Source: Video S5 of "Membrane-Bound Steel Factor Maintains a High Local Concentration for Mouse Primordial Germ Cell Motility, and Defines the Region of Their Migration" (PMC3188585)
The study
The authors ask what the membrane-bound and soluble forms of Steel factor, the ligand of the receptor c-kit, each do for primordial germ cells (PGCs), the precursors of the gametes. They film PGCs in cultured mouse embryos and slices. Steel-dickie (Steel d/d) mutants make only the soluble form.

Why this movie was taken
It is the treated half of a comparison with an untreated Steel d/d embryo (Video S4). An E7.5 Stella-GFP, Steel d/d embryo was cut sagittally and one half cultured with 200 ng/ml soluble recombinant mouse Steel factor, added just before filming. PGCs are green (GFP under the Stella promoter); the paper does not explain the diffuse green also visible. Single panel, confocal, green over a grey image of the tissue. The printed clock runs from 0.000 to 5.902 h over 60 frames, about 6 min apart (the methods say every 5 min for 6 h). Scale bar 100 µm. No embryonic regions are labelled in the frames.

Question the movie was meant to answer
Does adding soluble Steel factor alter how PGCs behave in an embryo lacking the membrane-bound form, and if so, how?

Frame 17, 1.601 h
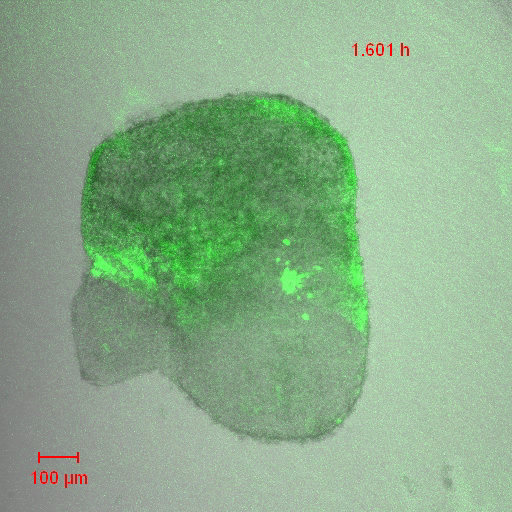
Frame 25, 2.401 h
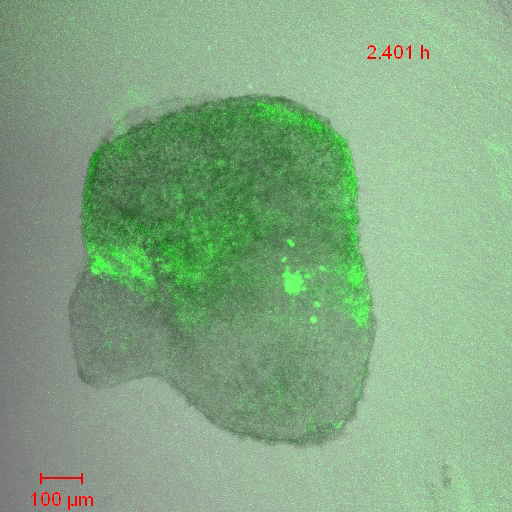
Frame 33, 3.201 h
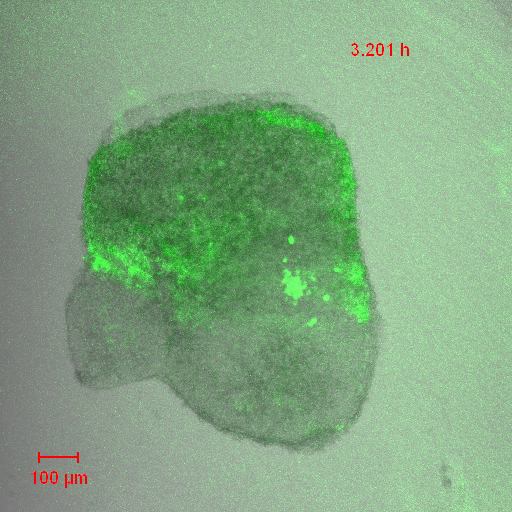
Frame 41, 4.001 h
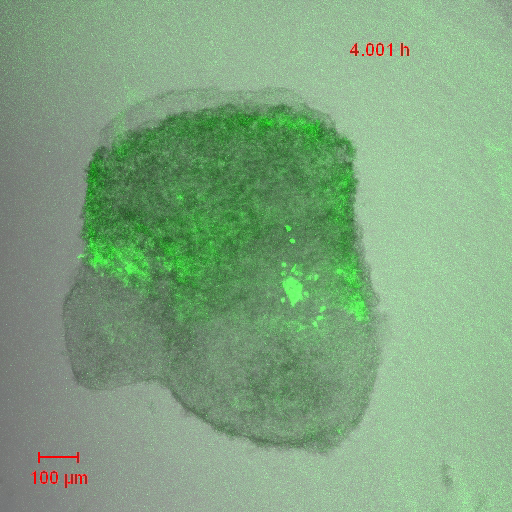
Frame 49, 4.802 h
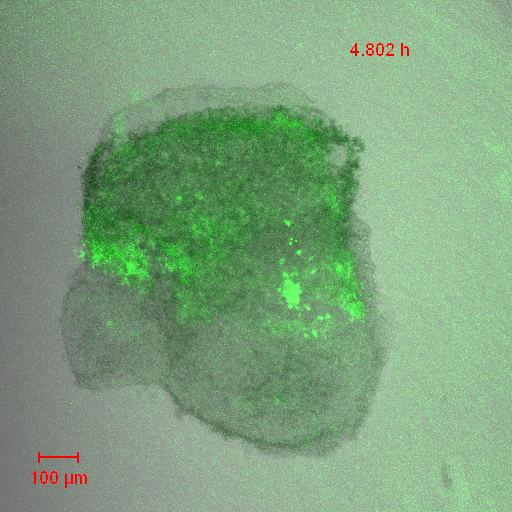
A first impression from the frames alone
Edge PGCs leave one by one under soluble Steel factor while a shrinking core stays together. Frames: a nearly smooth group becomes lobed, sheds bodies from about 1.1 h, and ends as a smaller irregular core with about a dozen separate bodies around it. Exits are staggered, and cells pause, turn and reverse. From the earlier control comparison, the untreated Steel d/d group stays compact, so soluble ligand probably raises motility and exit. Inference: all cells share the bath, so ligand supply alone cannot set who leaves. Edge cells may have fewer contacts to break, better ligand access, or different c-kit levels. The delay of about an hour could be ligand penetration, a slow change in adhesion, or recovery from cutting.

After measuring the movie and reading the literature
Germ-cell clump loosens in added Steel factor
In one mutant half-embryo given extra Steel factor, four germ cells could be followed leaving a clump at different times, which fits the motility rescue the authors already report; other late cells came into view away from the clump, so the visible scatter overstates the shedding.

The limits come first. This is one treated half-embryo seen in a single confocal view, with no vehicle-treated partner. Whether the factor caused the departures, and whether any body changed depth, cannot be settled here.

Primordial germ cells in Steel d/d embryos clump at the base of the allantois. The first reader saw such a clump, under soluble Steel factor, losing edge cells one by one around a persistent core. The central event is real but smaller than it looks. Of 14 long tracks that reach the end, four start at the visible rim and travel 61-108 µm from it, leaving at about frames 3-8, 12, 36 and 44. Separate bodies rise from 5.9 to 19.3 and the core's signal share falls from 0.59 to 0.36. By the same share measure, both Steel d/d movies without added factor consolidate: V4 from 0.52 to 0.85, V3 from 0.56 to 0.78.

Several findings go against the original wording. Satellites are present in frame 1, and one cell buds within 40 minutes, so there is no hour's delay. The four exits all end in the right half of the field, not on all sides, but four cells are too few to call that a bias. Two satellites appear to merge with the core. Three late bodies fade in away from it, the green band beneath it brightens from 41 to 68 while a reference area stays flat, and the grey texture changes. Cells are therefore coming into view as well as leaving. Outside that band and the right flank the rise is weak, 7.8 to 8.6 at the strictest threshold. The core itself is clipped in green, so calm and shuffling cells there would look alike.

The simplest account is the authors' own: more ligand raises motility and tips the balance away from aggregation. A cell in the middle of a packed group has nowhere to go, so edge-first departure needs no special edge state. That step is inference. Contact number, c-kit level, adhesion and ligand access were not measured.

The paper already carries the substance. Fig 4 shows this embryo, its fanning tracks and its higher displacement. Fig 5A shows diverging arrows, the Discussion says added factor overcomes clumping, and Fig 6 shows dispersal at E11. Drosophila germ cells also separate from a cluster by migratory force. What is left is the possible traffic back into the clump, too thin to claim. Unclipped tracking in depth, with vehicle controls, would settle it.

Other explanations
1. Focus change or tissue flattening reveals cells that were already separate. FOR: three tracks fade in away from the core, the band brightens from 41 to 68, grey texture rises, and most of the count rise lies in the excluded zone. AGAINST: four exits are followed continuously from the rim and were bright beforehand. 0.2 as the main cause; almost certainly part of the late count.
2. Edge cells differ (c-kit, adhesion, ligand access). FOR: nothing measured. AGAINST: geometry suffices; inner cells unresolved. 0.1, untested.
3. Embryo-to-embryo looseness or recovery from cutting. FOR: satellites at frame 1; no paired vehicle half. AGAINST: V3 and V4 were also cut and consolidate. 0.1-0.15.
4. An hour of ligand penetration delay. AGAINST: bud at 0.2-0.7 h, satellites at the start. Not supported.
5. Division. FOR: the upper satellite becomes a doublet, and tracks 14/17 may come from satellite 3 splitting. Adds bodies, does not explain the four exits.

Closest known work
PMC3188585 (opened; the source, nearest): same movie, motility rescue and release from clumps. Left over here: the order of the exits, two apparent mergers, and the warning that some late bodies come into focus; none is strong enough to claim as new biology.
PMC7479147 (opened, passages): Drosophila PGCs separate individually from a tight cluster through inherent migratory forces with E-cadherin retained; tre1 mutants migrate randomly and fail to separate. Same idea that migratory force drives separation; differs in species and receptor, and its finding that guidance matters is not addressed here.
PMC3245308 (opened, passages): secreted Kit ligand polarises and reorients cultured mouse PGCs; no cluster dispersal.
Gu et al. 2009 (Steel-null clumps, E7.5), cited by the source, was not found by search and not opened.

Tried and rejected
One-hour delay: rejected. Shedding on all sides: not upheld; a one-sided bias, which my first version claimed, is also withdrawn because four exits are too few. Track 8 as a probable exit: withdrawn, it fades in 13 px from the rim. All late bodies as shed cells: rejected. Resolving core cells: impossible because of clipping. A first robustness run gave no output; the lighter rerun keeps the end contrast with V4 and V3 but segments the earliest bin poorly (core 192 px). Searches found no paper on edge-first PGC release by Steel factor; that does not prove absence.

